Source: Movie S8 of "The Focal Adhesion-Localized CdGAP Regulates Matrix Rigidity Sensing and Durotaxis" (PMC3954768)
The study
The authors use siRNA to deplete cdGAP, a GTPase activating protein for Rac1 and Cdc42 found at focal adhesions, in human U2OS osteosarcoma cells. They compare cells on fibronectin-coated PDMS that is soft (about 1 kPa) or hard (about 1 MPa), looking at shape, movement and adhesions.

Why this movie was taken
It is one of four matching films (control or cdGAP siRNA, soft or hard PDMS) used to follow focal adhesions over time. This one is cdGAP siRNA on hard PDMS. The cells stably express vinculin-YFP, a focal adhesion marker, shown in grey on black; expression differs from cell to cell. Single panel, live confocal imaging with a 63x oil objective. Images were taken every 2 min and play at 10 frames per second. Some of the file's 46 frames appear to be repeats, so the total real time is uncertain. No clock or scale bar is seen in the first and last frames.

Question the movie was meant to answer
How do vinculin-marked adhesions behave over time in cdGAP siRNA-treated cells on a hard substrate?

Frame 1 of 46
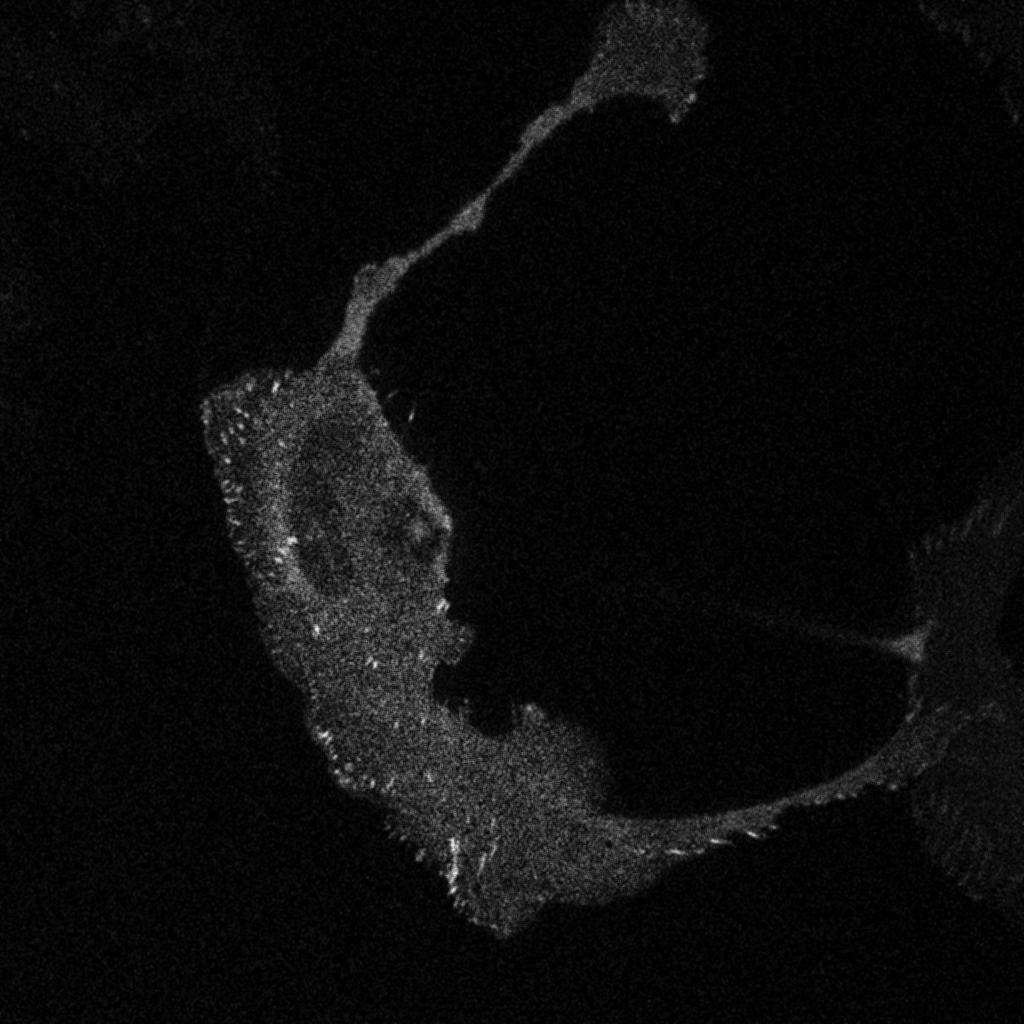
Vinculin gathers where this U2OS cell grips the fibronectin on stiff PDMS. Integrins bind fibronectin, talin links them to actin, and myosin pull stretches talin so that it exposes sites for vinculin, which reinforces the link. From other work, Rac1 drives lamellipodia and helps stabilise new adhesions without being essential for them (PMC3817791), and cdGAP loss raises Rac1 and Cdc42 activity in podocytes (PMC9636259). Depletion should therefore leave more of both active here, although this film does not report their activity. The test is whether adhesions form, grow, slide or disassemble differently without cdGAP when the substrate resists pulling.

At the start, the main cell is spread and well anchored, but much of its vinculin is still a diffuse cytosolic pool, dimmer over the nucleus. Its adhesions are mostly short and crowd the outer convex margin, including the broad corner beside the nucleus, with a few beneath the body. Longer streaks at the opposite end and along the arm reaching a dimmer neighbour probably mark sites under sustained, directed tension. A thin strand joins the body to a distant fan-shaped pad with small adhesions at its rim; it could be a stretched tail or a link to another cell. The concave margin has few adhesions, plus small ruffle-like lobes. One frame cannot show which edge is advancing.

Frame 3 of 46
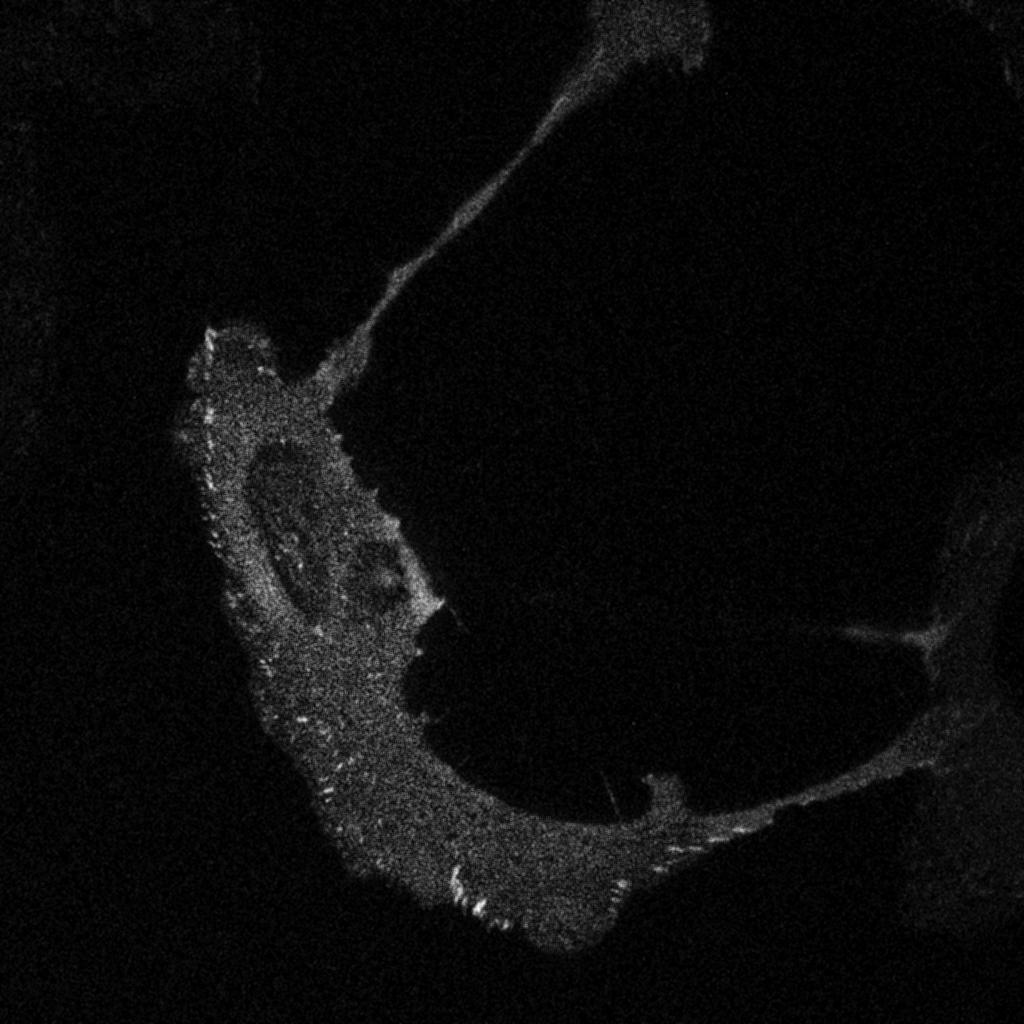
The cell advances its outer convex margin while its concave side withdraws, though so short an interval cannot show whether this polarity will last. The outer margin puts rounded lobes beyond the adhesion row at the corner beside the nucleus, and the broad lobe on the concave side shrinks to a stub beside a fine retraction fibre. The nucleus shifts toward the advancing side. Actin polymerisation probably drives the front, and myosin contraction the rear.

Adhesions turn over as the cell passes. New short ones appear near the advancing margin, while many earlier spots fade. The bright one on the concave edge instead keeps its place as the margin draws back around it into a vinculin-rich point trailing a fine fibre, as expected if that grip resists contraction. The cluster beside the nucleus leaves weaker spots at about the same place, now beneath it, as expected if adhesions stay fixed while the cell moves over them. The streak group at the far end persists and gains bright members along the edge, so probably bears sustained load. Without the matching control, none of this can be credited to cdGAP loss.

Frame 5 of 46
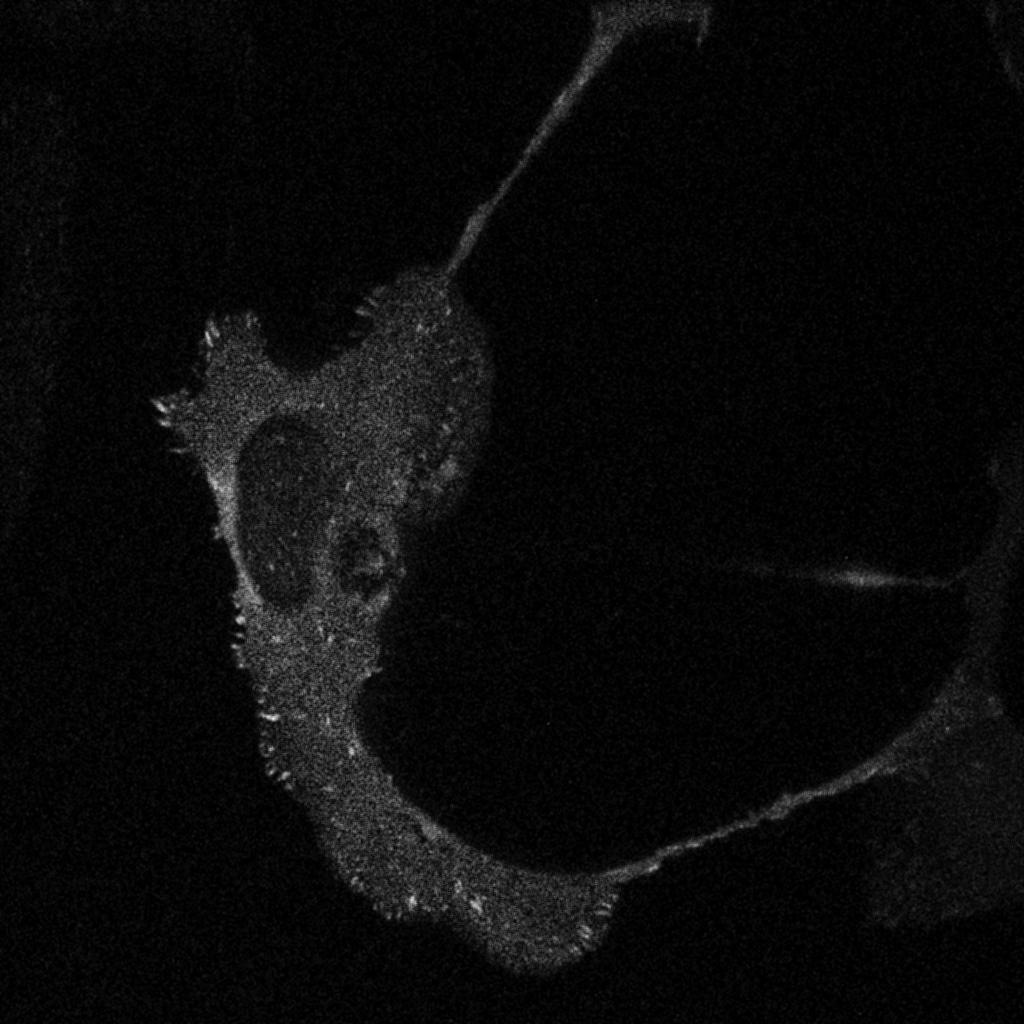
The cell opens a second front on its concave side. A broad lamella first swells from the base of the thin strand and then fans out over the concave side near the nucleus. Its smooth rim runs ahead of faint vinculin spots, as expected if actin polymerisation outpaces adhesion maturation. Short oblique adhesions line its notched flank. Local Rac1 activity is a likely driver, but it is not measured here.

The outer margin has meanwhile stalled, drawing in slightly beside the nucleus. A rounded lobe there spreads, then collapses into a spiky corner with elongated adhesions at its tips, suggesting that contraction is loading the few grips left. Farther along this edge, one bright adhesion stays in place, so stable sites coexist with fast turnover.

The arm toward the neighbour thins to a cord and loses most of its streaks, so those adhesions were less durable than I suggested. The distant pad also draws back along the strand, leaving a spiky corner at its rim.

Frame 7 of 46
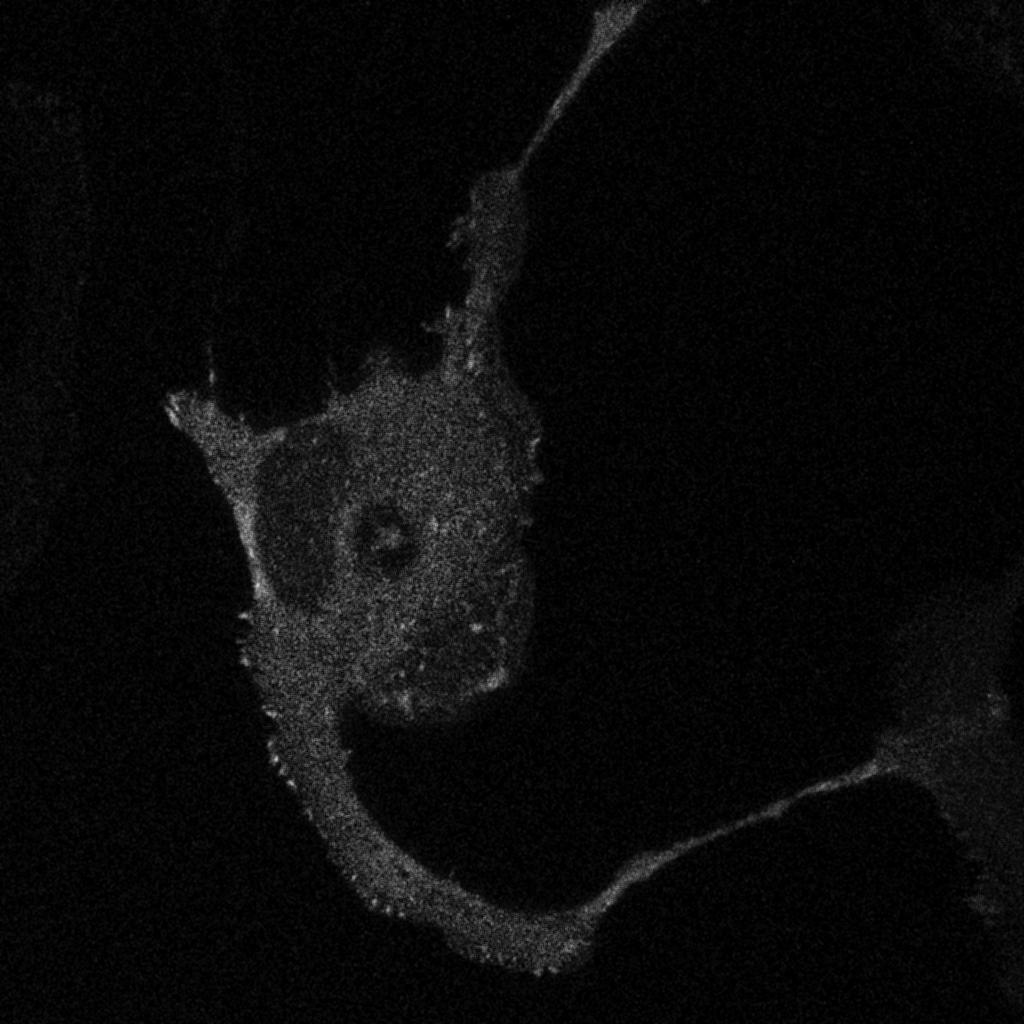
The cell is repolarising toward its concave side. The lamella broadens and then sweeps along that margin, past the vinculin-poor round body beside the nucleus. Its first-formed stretch slows and becomes notched, with short adhesions along the rim, while the newer stretch advances faster and shows a few bright spots near its corner. Protrusion and anchoring therefore alternate locally, probably as Rac1-driven actin growth gives way to myosin-loaded grips. The cell also spreads up the thin strand, making small adhesions along its flank.

The outer corner is now a rear. One of its two spikes, still tipped with adhesions midway through, has collapsed to a fine fibre; the other keeps its bright adhesions as it narrows. This supports contraction loading the last grips. Farther along, rows of short adhesions hold nearly still and pin the margin, but streaks at the narrowing far end give way to small dots, though a focus change could dim some. Turnover differs by region, rather than adhesions being uniformly unstable.

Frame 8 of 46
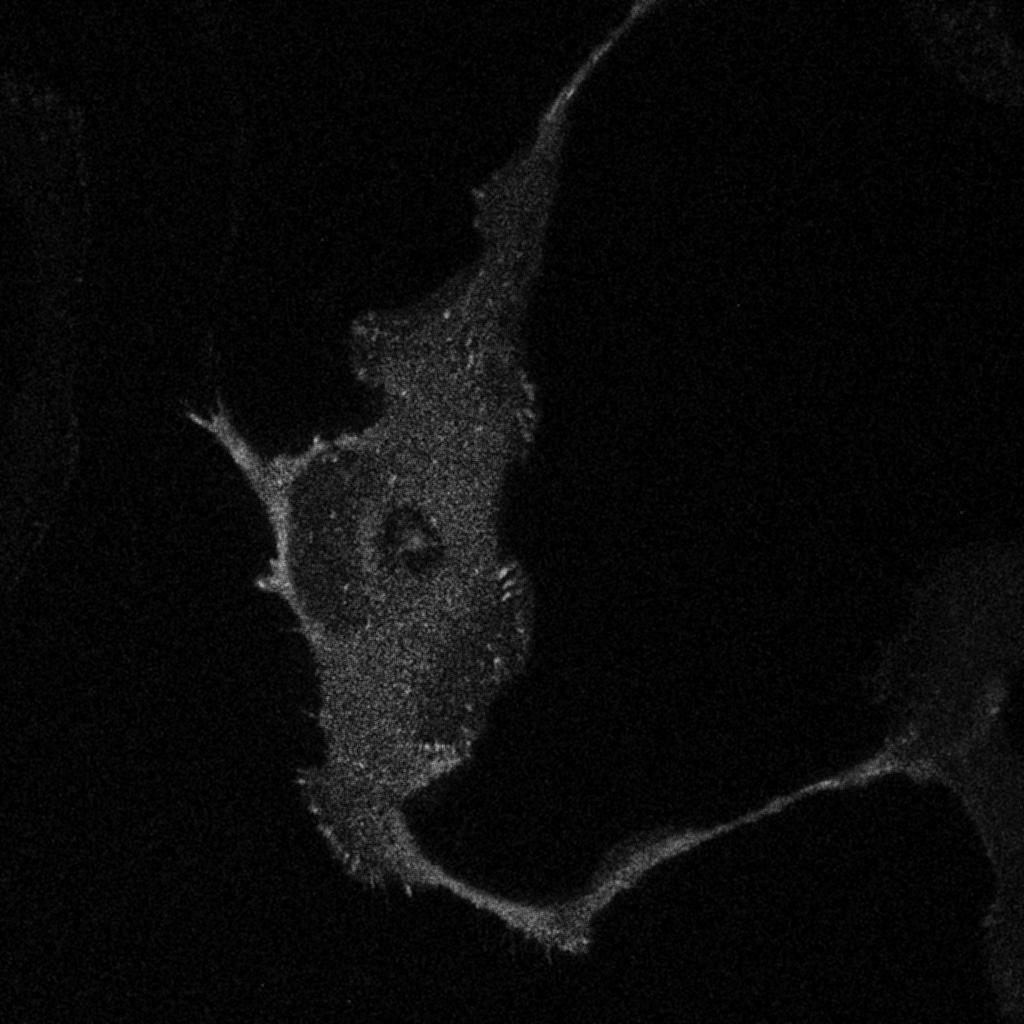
The cell now releases its rear and elongates along a new axis, from the thin strand to the arm. The outer margin draws in beside and below the nucleus, which shifts toward the concave side with the body. The rows of short adhesions I described as pinning this margin were only a temporary brake: near the nucleus they give way to a small spiky stub and fine fibres. The outer corner thins to a forked tip without its bright adhesions, and the far arm collapses to a cord. Myosin pull probably exceeded what these grips could hold, with active disassembly possibly helping. Some adhesions still hold at the base of the arm.

Meanwhile, protrusion widens the strand into a lamella, with a new lobe toward the nuclear side. On the concave side, the front extends toward the arm and gains a row of short adhesions, while three oblique streaks brighten just behind its rim, consistent with nascent adhesions maturing under load. Between these fronts the margin draws in, so protrusion remains local.

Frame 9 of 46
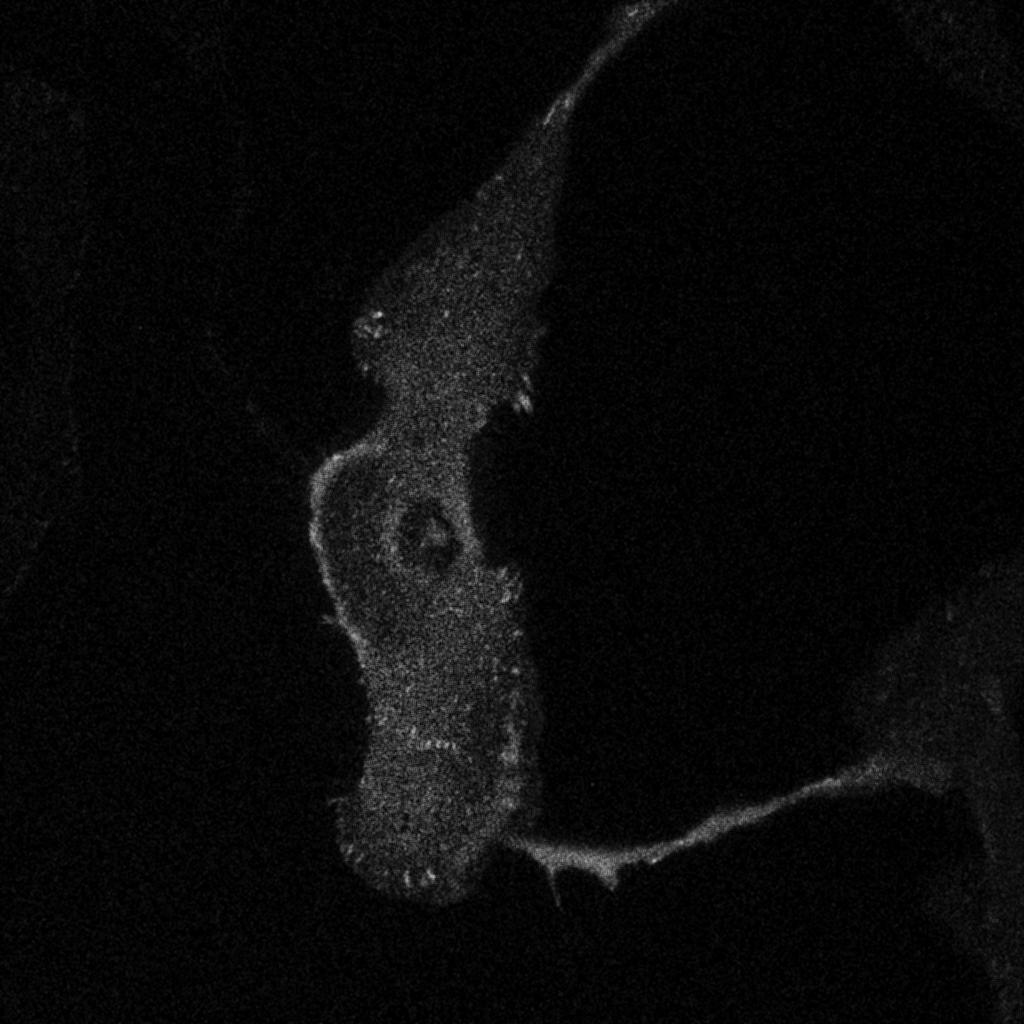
The cell completes its rear release beside the nucleus and advances its front toward the arm. The forked tail is gone, leaving a smooth, rounded margin drawn tight around the nucleus, which shifts toward the concave side with its neighbouring round body. Myosin contraction, once the last grips failed, is the likely cause.

At the front, a thin lamella fills the notch at the arm's base, with a line of vinculin spots set back from its rim. The short adhesion row once near the edge keeps its place and now lies deep under the body, again showing the cell passing over fixed adhesions. The three oblique streaks I read as maturing have mostly faded as the margin behind them draws in, so that strengthening was brief.

The arm lifts into a straighter cord trailing fine fibres, suggesting lost grips and tension between the cells, while its old base rounds into a lobe with short adhesions. Toward the strand, another lamella smooths out and holds a bright cluster at its corner, leaving a waist between two spreading ends.

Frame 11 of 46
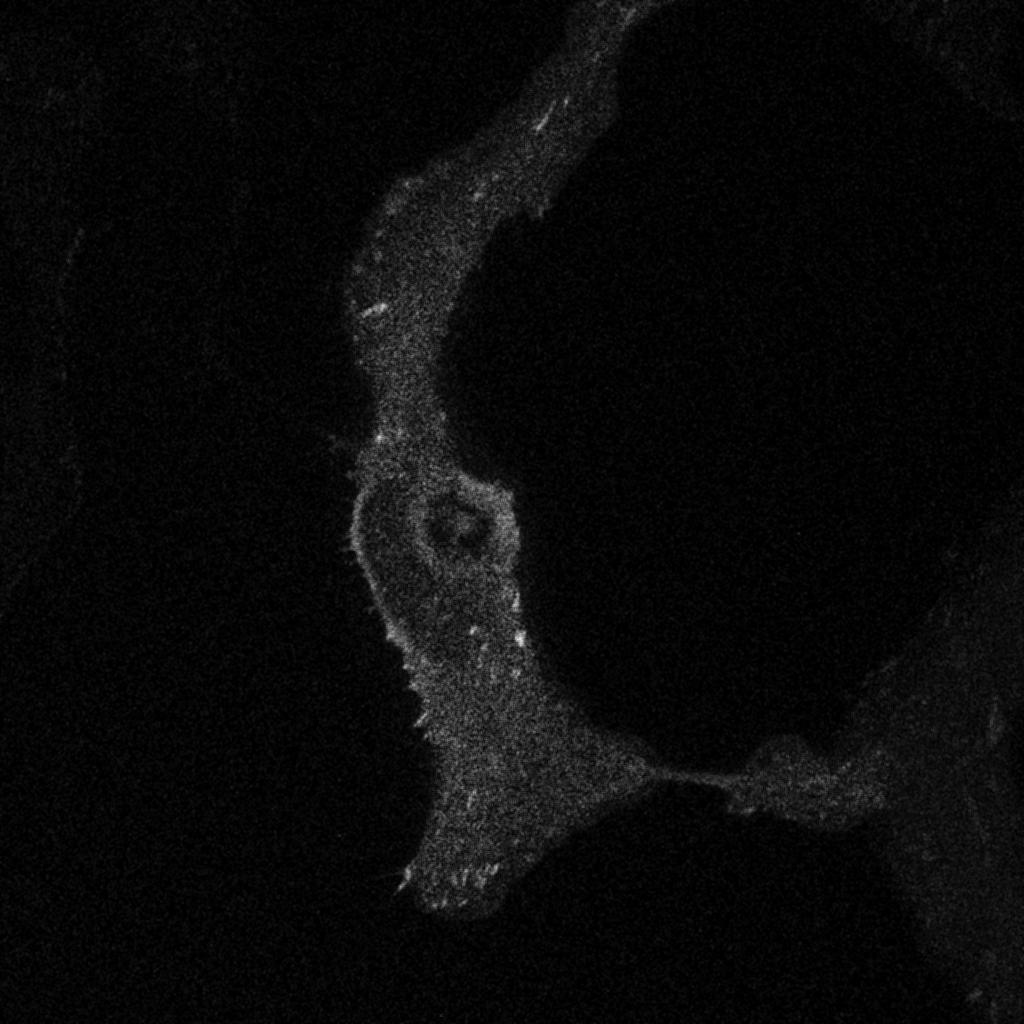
The cell is being drawn out between two opposed protrusive ends while its middle narrows. At the arm, the broad front tapers into a triangle along the cord. The cord's thick, kinked part moves toward the neighbour and then spreads into a lobed pad, leaving a thin bridge; whether the pad belongs to this cell is unclear. At the other end, the strand widens around a streak that barely moves, while the concave flank peels back from its bright adhesions, lengthening the waist.

Adhesion fate tracks local mechanics. The spots behind the advancing front and the row beneath the body fade, so for these, passage under the cell ends in disassembly. On the concave margin below the nucleus, fixed spots brighten as the edge draws in to them, and short spikes line the withdrawing outer margin, probably as tension concentrates there. The lobe beside the arm elongates its adhesions as it narrows. The bright rim bulging around the vinculin-poor round body probably reflects thicker cytoplasm rather than new adhesion.

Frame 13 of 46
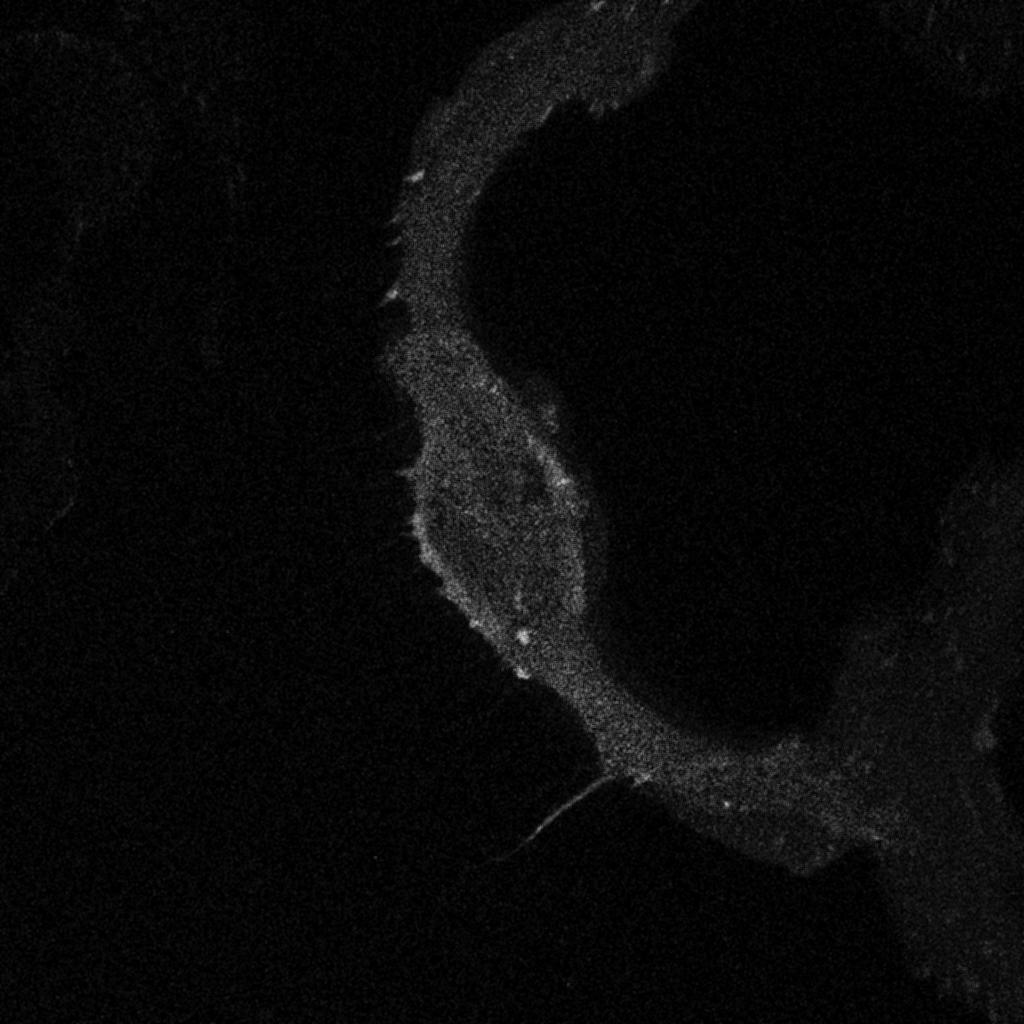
The cell pulls in its tail and moves its body toward the concave side, while the arm reopens as a broad route toward the neighbour. The lobe beside the arm first narrows to a point with its adhesions crowded along it, then collapses to one retraction fibre. Elongation there preceded failure, probably because myosin tension outlasted the grips. Meanwhile the thin bridge fills to a thick band with vinculin like the body's, so the pad I left unassigned is probably this cell's own protrusion.

The clearest adhesion is the bright one on the concave margin: it stays put as the body passes over it and now lies near the trailing edge, still bright. Passage under the cell therefore does not always end in disassembly. Beyond the nucleus a faint, thin lamella leads the concave edge with few adhesions.

Toward the strand, the outer margin withdraws to spiky, adhesion-tipped points. One of these adhesions slides inward by a little under a tenth of a nuclear length, as expected under rear contraction.

